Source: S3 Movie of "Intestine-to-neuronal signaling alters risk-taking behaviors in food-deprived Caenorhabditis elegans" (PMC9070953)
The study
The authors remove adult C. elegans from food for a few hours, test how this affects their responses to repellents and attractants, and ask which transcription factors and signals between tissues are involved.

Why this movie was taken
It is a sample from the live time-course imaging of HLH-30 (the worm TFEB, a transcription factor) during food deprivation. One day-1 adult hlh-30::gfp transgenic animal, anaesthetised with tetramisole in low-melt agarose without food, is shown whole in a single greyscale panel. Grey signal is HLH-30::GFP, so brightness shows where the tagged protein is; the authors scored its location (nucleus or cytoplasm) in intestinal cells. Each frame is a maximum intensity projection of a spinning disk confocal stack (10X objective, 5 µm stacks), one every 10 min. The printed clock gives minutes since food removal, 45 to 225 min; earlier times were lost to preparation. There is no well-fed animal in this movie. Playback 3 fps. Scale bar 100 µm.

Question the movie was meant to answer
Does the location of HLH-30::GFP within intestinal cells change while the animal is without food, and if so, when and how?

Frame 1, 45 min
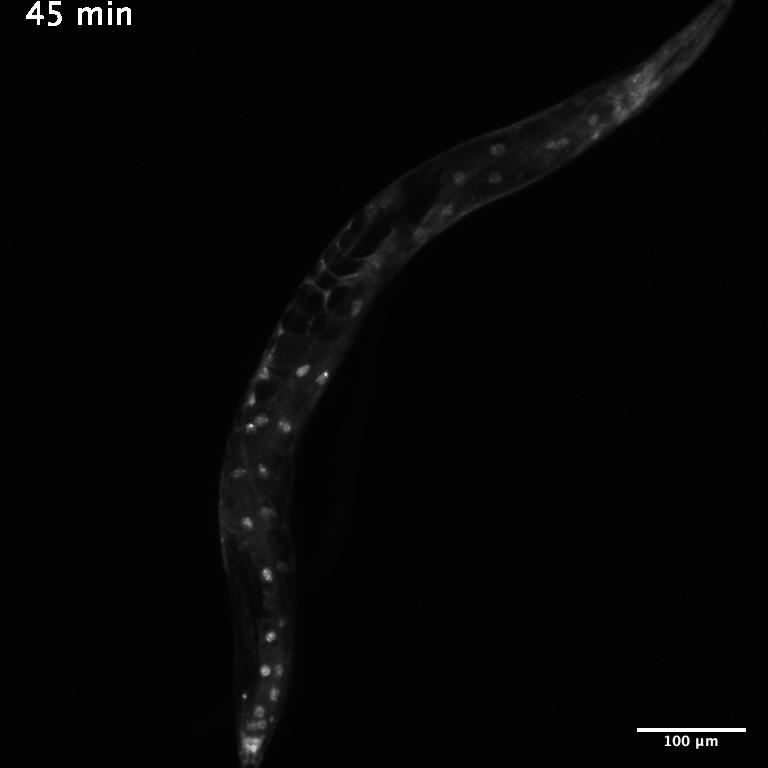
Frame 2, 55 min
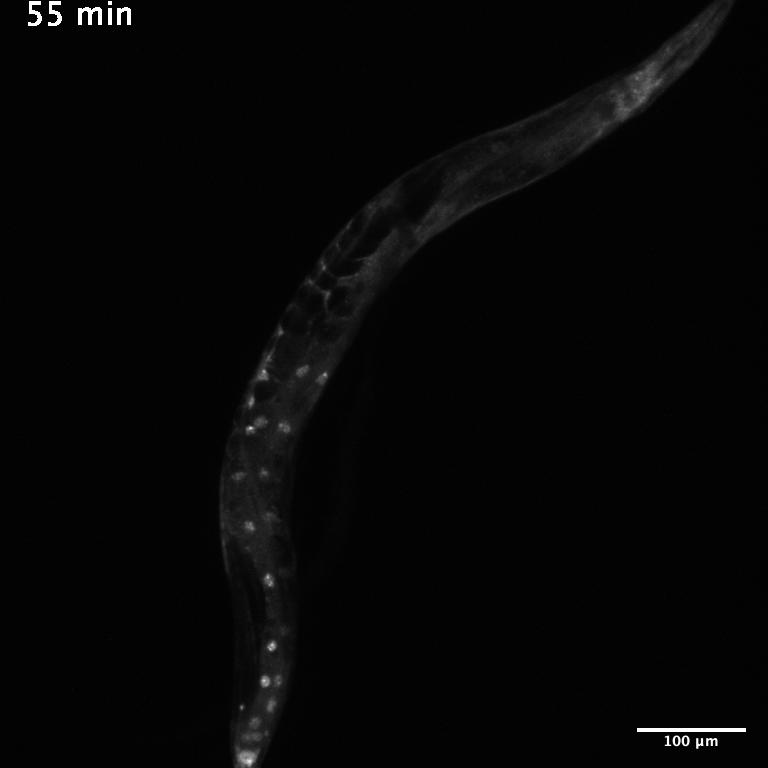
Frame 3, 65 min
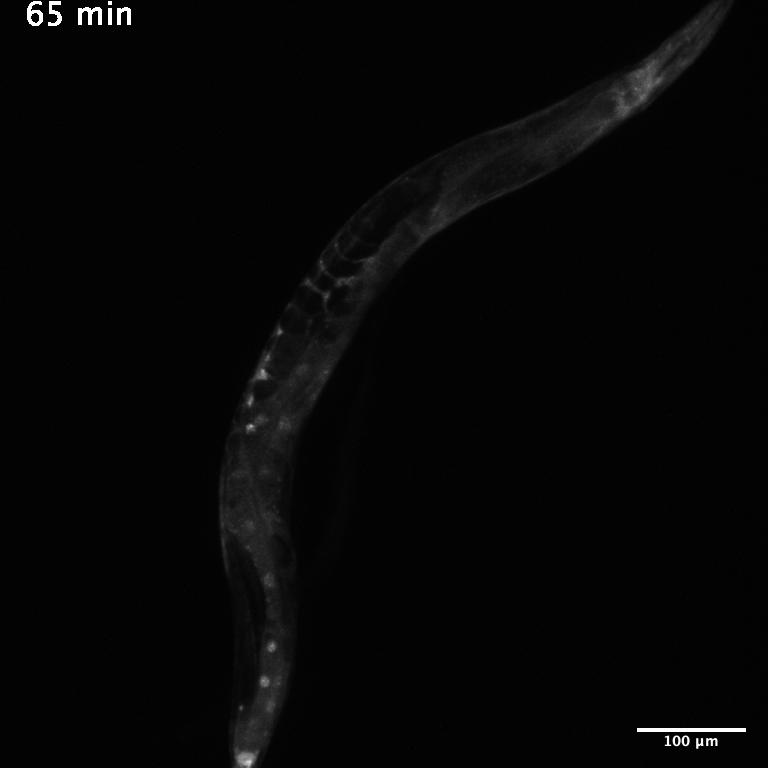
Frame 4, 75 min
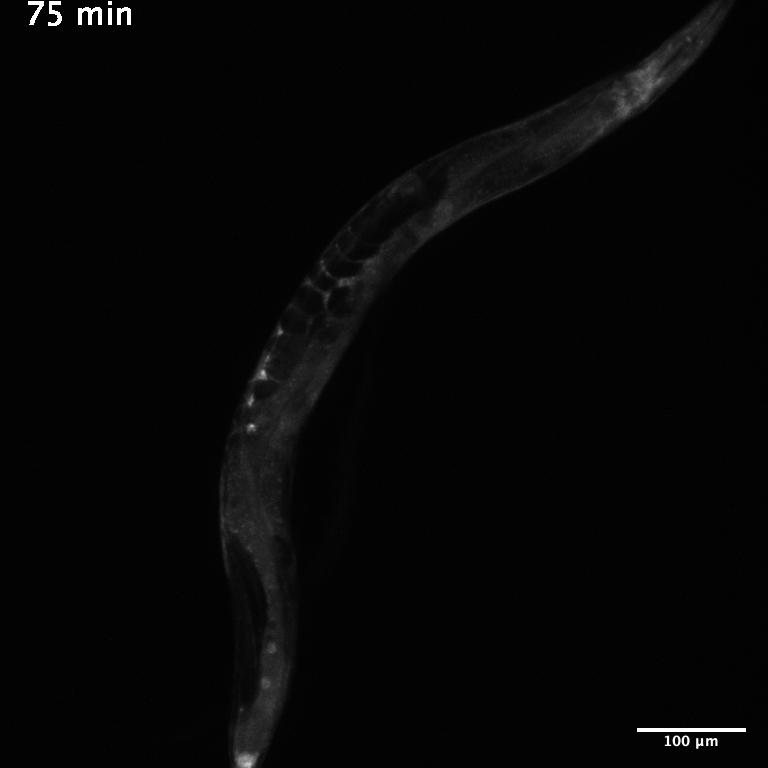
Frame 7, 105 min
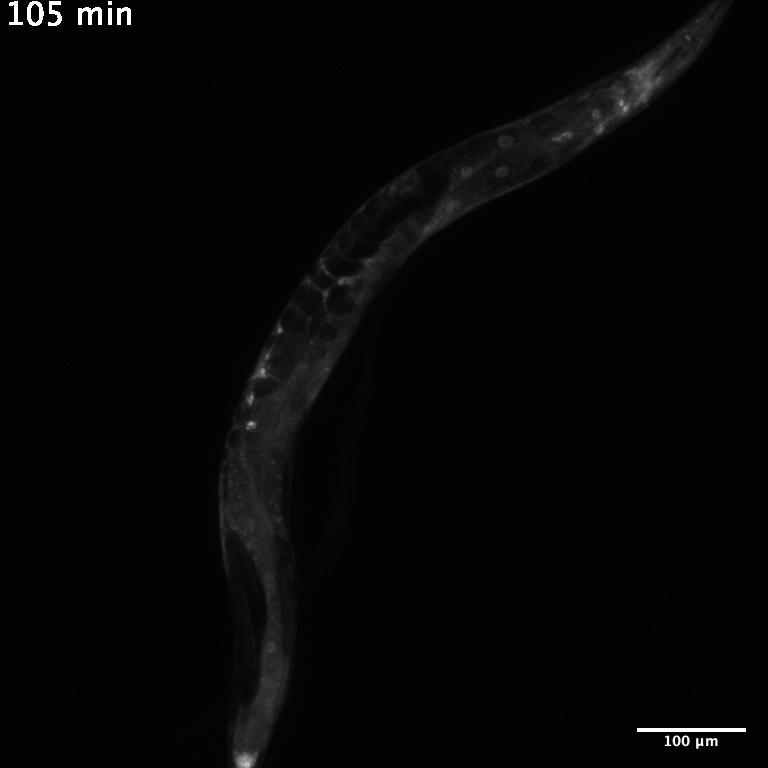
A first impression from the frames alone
Anterior gut cells run ahead of posterior cells in both import and export, leaving the two ends in opposite states. Frames: anterior nuclei empty first (by 55 min), refill first (from 85-105 min) and empty first again (135-165 min). At 105 min anterior nuclei are filled while posterior ones are nearly empty; by 165 min the reverse holds. Opposite movement at the same time excludes a whole-animal brightness change as the full cause. Inference: the gut is not one switch but a set of cells with graded timing, through a head-to-tail signal, graded nutrient stores or graded TOR sensitivity. If the nucleus is where HLH-30 signals to other tissues, different gut regions would be signalling at different times, and scoring an animal as simply nuclear or cytoplasmic would hide this.

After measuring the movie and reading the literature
Starving worm's gut switches front before back
In one starving worm, a hunger-responsive gene regulator left the nuclei of gut cells, returned and largely left again, with front-gut nuclei generally changing before back-gut nuclei, so the two ends were briefly in opposite states.

This is one animal, with no fed control and no second worm to test. Within it, the gut does not handle HLH-30 as one unit. I followed 22 hand-picked gut nuclei from behind the pharynx to the rectum. HLH-30 was nuclear at 45 min, left, returned and largely left again. Median half-times for front (7 nuclei) and back (10) were 51 and 60 min for the first loss, 97 and 122 for the return, and 144 and 177 for the second loss, with no overlap between front and back; middle nuclei overlap both.

The strongest evidence is opposite movement at the same time. From 65 to 75 min, 7/7 front nuclei gained signal and 0/10 back nuclei did; from 125 to 135 min it was 0/7 and 10/10. Changes in laser, focus or display cannot do that. Fixed measuring positions give the same order and cytoplasm points do not. The reverse state at 165 min is partial: front nuclei keep 22-40% of their second peak.

One test went partly against this. Automatic spot picking, which also catches spots I could not verify as gut nuclei, gives a weaker order: at its strictest, rho 0.58 for return and 0.38 for second loss. Early return held in 12/15 front spots and late return in 13/14 back spots, but early second loss in only 8/15 front spots.

What sets the order is untested. Back cytoplasm falls as its nuclei fill, as protein movement would give; the front shows no such mirror. The lag grows from the first loss to the return, but not clearly afterwards, and the middle gut stays filled for the shortest time. Regional sensitivity is my inference; stores, TOR and gap junctions were not examined. Heat alone drives HLH-30 into nuclei, so warm agarose or light might cause part of the cycle. Orientation, judged from anatomy, is likely but not certain.

The paper calls the localisation dynamic and scores whole animals; in Fig 4H the nuclear fraction rises again in two of three sets. I found no front-back timing in its text, Figs 4 and 5 or letters. The nearest paper I opened scores nuclei at one end of the worm under heat, without timing; another finds that front gut cells respond differently to fasting.

If this repeats, whole-animal scores mix cells at different phases. The test is region-by-region scoring of the other Fig 4H animals, plus fed animals and worms turned around in the well.

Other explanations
1. Brightness, bleaching, focus, drift: under 5%. Opposite signs (7/7 v 0/10, then 0/7 v 10/10), flat worm mean and null points exclude it as the main cause.
2. Brighter back nuclei stay visible longer: about 5%; half-changes and amplitude control.
3. Selection of nuclei by hand: about 10% that it creates the order. Weaker order under automatic picking speaks for it; fixed-position result and 12/15 v 13/14 re-entry at strict picking speak against.
4. Head and tail confused: about 7%. The upper end looks like pharynx and nerve ring, the lower ends in a very bright rectal-type patch. The split would remain, the order flip.
5. Handling (warm agarose, repeated laser, tetramisole, oxygen or drug gradients) rather than hunger: about 45% for the cycle. Heat alone sends HLH-30 into nuclei; no fed animal is shown. Untested.
6. Dying animal with a front-to-back calcium wave: under 10%. Direction is similar, but nuclei refill and structure holds to 225 min.
7. Chance in one animal: cells are not independent, so p-values and bootstrap do not speak for other worms.

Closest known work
Nearest: PMC13684650 (passages opened; 2026 preprint): scores HLH-30 under heat with a class for nuclei at the anterior or posterior end only, so regional mixtures are recognised. Not there in what I read: timing order, exit and re-entry.
PMC9070953 (source, opened): same movie, animal-level rise and fall; no regional timing.
PMC13675006 (passages opened): INT1 and INT2-9 cells respond differently to fasting and refeeding, and INT1 secretes INS-7; translatome, not HLH-30 movement. PMC12621888: preprint, abstract only.
PMC6098152 (passages): mammalian TFEB shuttles continuously in cultured cells; no tissue order.
PMC3720247 (passages): front-to-back calcium and death wave needing INX-16; not HLH-30.
PMC9941123 (passages): DAF-16 nuclear intensity by tissue; no match for anterior/posterior or wave.
PMC5991088, PMC4804169, PMC7188304 (passages): HLH-30 control by export, MML-1/TOR, ALFA-1; no graded gut timing seen.
Left as new: region-ordered exit, re-entry and second exit of HLH-30 within one living gut.

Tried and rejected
Rejected as main cause: brightness change, bleaching, drift, saturation, amplitude and local brightness, peak-seeking bias and doubtful anterior nuclei. Withdrawn: steady growth of the lag over all three steps. A pure fixed-speed wave is disfavoured, not excluded. Automatic picking, loose and strict, gave only a weak overall order. This animal could not be matched to a trace in Fig 4H. Ten searches, openly licensed papers only.

